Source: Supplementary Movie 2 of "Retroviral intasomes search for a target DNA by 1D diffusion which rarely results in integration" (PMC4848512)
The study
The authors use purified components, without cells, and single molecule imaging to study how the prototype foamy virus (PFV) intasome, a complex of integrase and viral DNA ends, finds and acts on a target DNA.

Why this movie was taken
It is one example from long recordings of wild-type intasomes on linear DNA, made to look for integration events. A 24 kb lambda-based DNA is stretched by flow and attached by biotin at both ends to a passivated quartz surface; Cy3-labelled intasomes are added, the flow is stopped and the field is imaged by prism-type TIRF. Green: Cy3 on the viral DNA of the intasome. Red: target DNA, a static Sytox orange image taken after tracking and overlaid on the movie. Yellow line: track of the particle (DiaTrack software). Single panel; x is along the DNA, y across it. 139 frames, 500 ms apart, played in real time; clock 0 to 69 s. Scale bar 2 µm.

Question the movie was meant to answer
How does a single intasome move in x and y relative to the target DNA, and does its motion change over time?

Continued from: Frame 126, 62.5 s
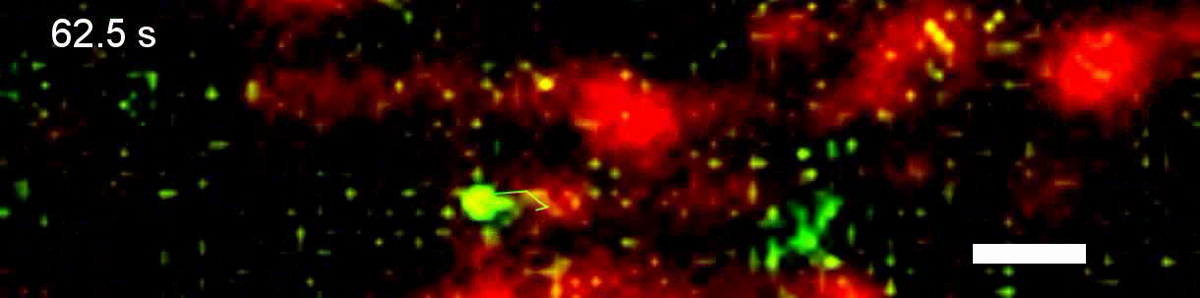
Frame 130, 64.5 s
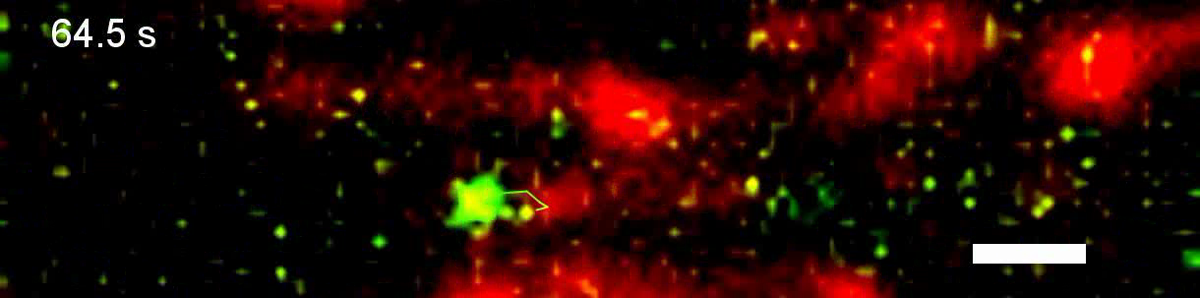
The intasome remains arrested, now about 54 s after it stopped, with no sign of release or renewed searching. Its Cy3 centre stays within about 0.1 µm in x and y. The outline stretches across the DNA axis at 63 s, tightens by 64 s and broadens again at 64.5 s, so the labelled viral DNA appears to stay put while the signal flickers.

The branched Cy3 signal seen nearly 6 µm away at 62.5 s has broken down by 63 s to two small specks, with dim fragments near there at 64.5 s. These lie at the spot that has lit up on and off throughout the movie, so they need not be remains of the branched particle, which probably left the evanescent field. At 63.5 s another strong Cy3 patch shows for one frame beside a bright Sytox patch nearly 11 µm along x. It is where a large signal stayed for about 2 s at 12.5–14.5 s, so particles may return to that place, on DNA or on the surface there. The contrast with the held complex still fits site capture, a stable strand-transfer product or quartz attachment.

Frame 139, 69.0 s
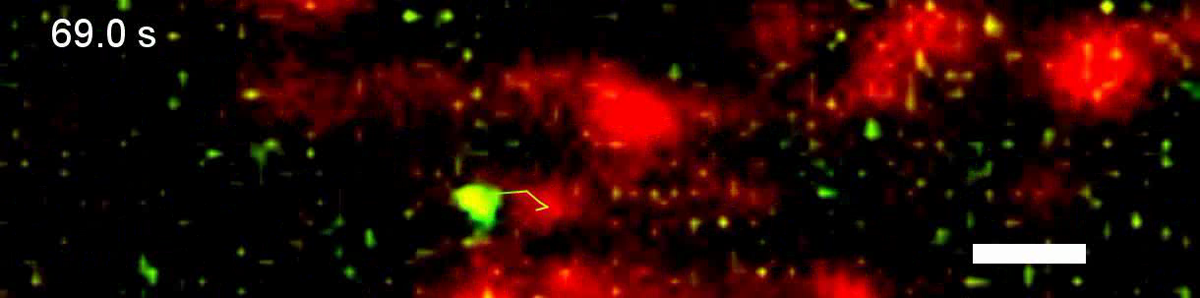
The intasome ends the recording still arrested, about 58.5 s after it stopped. Its Cy3 centre stays within roughly 0.1 µm in x and y. The outline spreads toward one side at 68 s and is smaller at 69 s, within its earlier flicker, so it does not show a viral end leaving.

Overall, the complex moved mostly along x for about 10 s, as expected for diffusion guided by a duplex, then became equally confined in x and y. Its jitter of about 0.05 µm on each axis does not grow over the following minute, as expected for one fixed hold rather than slow sliding. Integrase probably went from loose, mobile contact to that tight hold. Bent target before strand transfer, a stable product complex and quartz attachment remain possible, because neither DNA breakage nor release of viral ends is seen.

A compact Cy3 patch appears at 67 s about 6 µm along x and is gone by 67.5 s. That spot has lit up on and off from the first seconds to the end, so it is probably repeated brief binding or a blinking dye at a fixed place, not free particles passing by chance.

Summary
The PFV intasome, an integrase tetramer holding two viral DNA ends, has no motor, so it must reach a target site by thermal motion. By about 9 s the Cy3 signal had moved roughly 1.5 µm along x, with several reversals, but only about 0.2 µm in y, as expected for a complex guided by a duplex. The drawn track covers only the last steps, but the cluster can be followed through most earlier frames, so it is probably one particle. It travelled almost another micrometre until it stopped near 10.5 s. It then stayed within roughly 0.1–0.2 µm in both axes for about 58.5 s, to 69 s. Other Cy3 signals came and went without displacing it. Integrase probably passed from loose, mobile contact into one tight hold, such as captured target before strand transfer or the stable product complex. In other work single PFV contacts that could not react lasted 3–7 s, and the product complex was extremely long-lived (PMC6802197). Attachment to quartz would look the same. The movie shows neither DNA breakage nor release of viral ends.

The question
The movie answers this partly. The intasome first moved mainly along the DNA, with reversals at about 2.5, 3.5–5.5 and 8.5–9.5 s and a last step by 10.5 s. Steps from 4 to 10.5 s give a rough apparent diffusion coefficient of 0.1 µm²/s, from only 13 steps. Its motion then clearly changed: from 12 to 69 s x travel ceased, and jitter in both axes was about 0.05 µm and did not grow with time. The y spread, about 0.1 µm during the search, also fell, though brighter signal alone improves position accuracy. The arrest is clear; its cause is not. Sliding and hopping cannot be separated. The Sytox image was taken afterwards, so movement relative to the live DNA, and any cut, cannot be seen.

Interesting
1. The intasome stopped on the dim end of a 6 µm Sytox streak, about 1 µm from that end. Integrase may have captured or cut DNA there, with the last steps partly recoil of an arm toward its tether; or the complex neared a tether or stuck to quartz. In the paper's Movie 3, broken DNA after integration let the complex roam over about 2–3 µm. No such roaming occurs here, and the later Sytox streak still spans the site, so a long released arm is unlikely; a short arm, or a cut still bridged by the intasome, is not excluded. Low confidence in the cause. Test with live DNA imaging, labelled DNA ends, catalytically dead integrase and mapping of stop sites.

2. Cy3 strengthened in stages: about twofold after the first 4 s, then at least one and a half times more at the arrest, persisting to 69 s without decline. The cluster became fuller, not smaller. A position closer to the surface near a tether, or less motion blur, is likeliest; a multi-dye aggregate is possible. Moderate confidence in the change, low in its cause. Test with shorter exposures, counting of bleaching steps and two-colour viral ends.

3. Cy3 recurred throughout the movie at one spot about 6 µm from the arrested complex (for example 4.5, 12.5, 26.5, 35.5, 43 and 67 s), about 1 µm beyond the end of the Sytox streak. A surface-held dye may blink, or intasomes may repeatedly bind weakly there. Moderate confidence that the spot is real, low in its nature. Test with DNA-free surfaces, concentration series and dwell-time statistics.

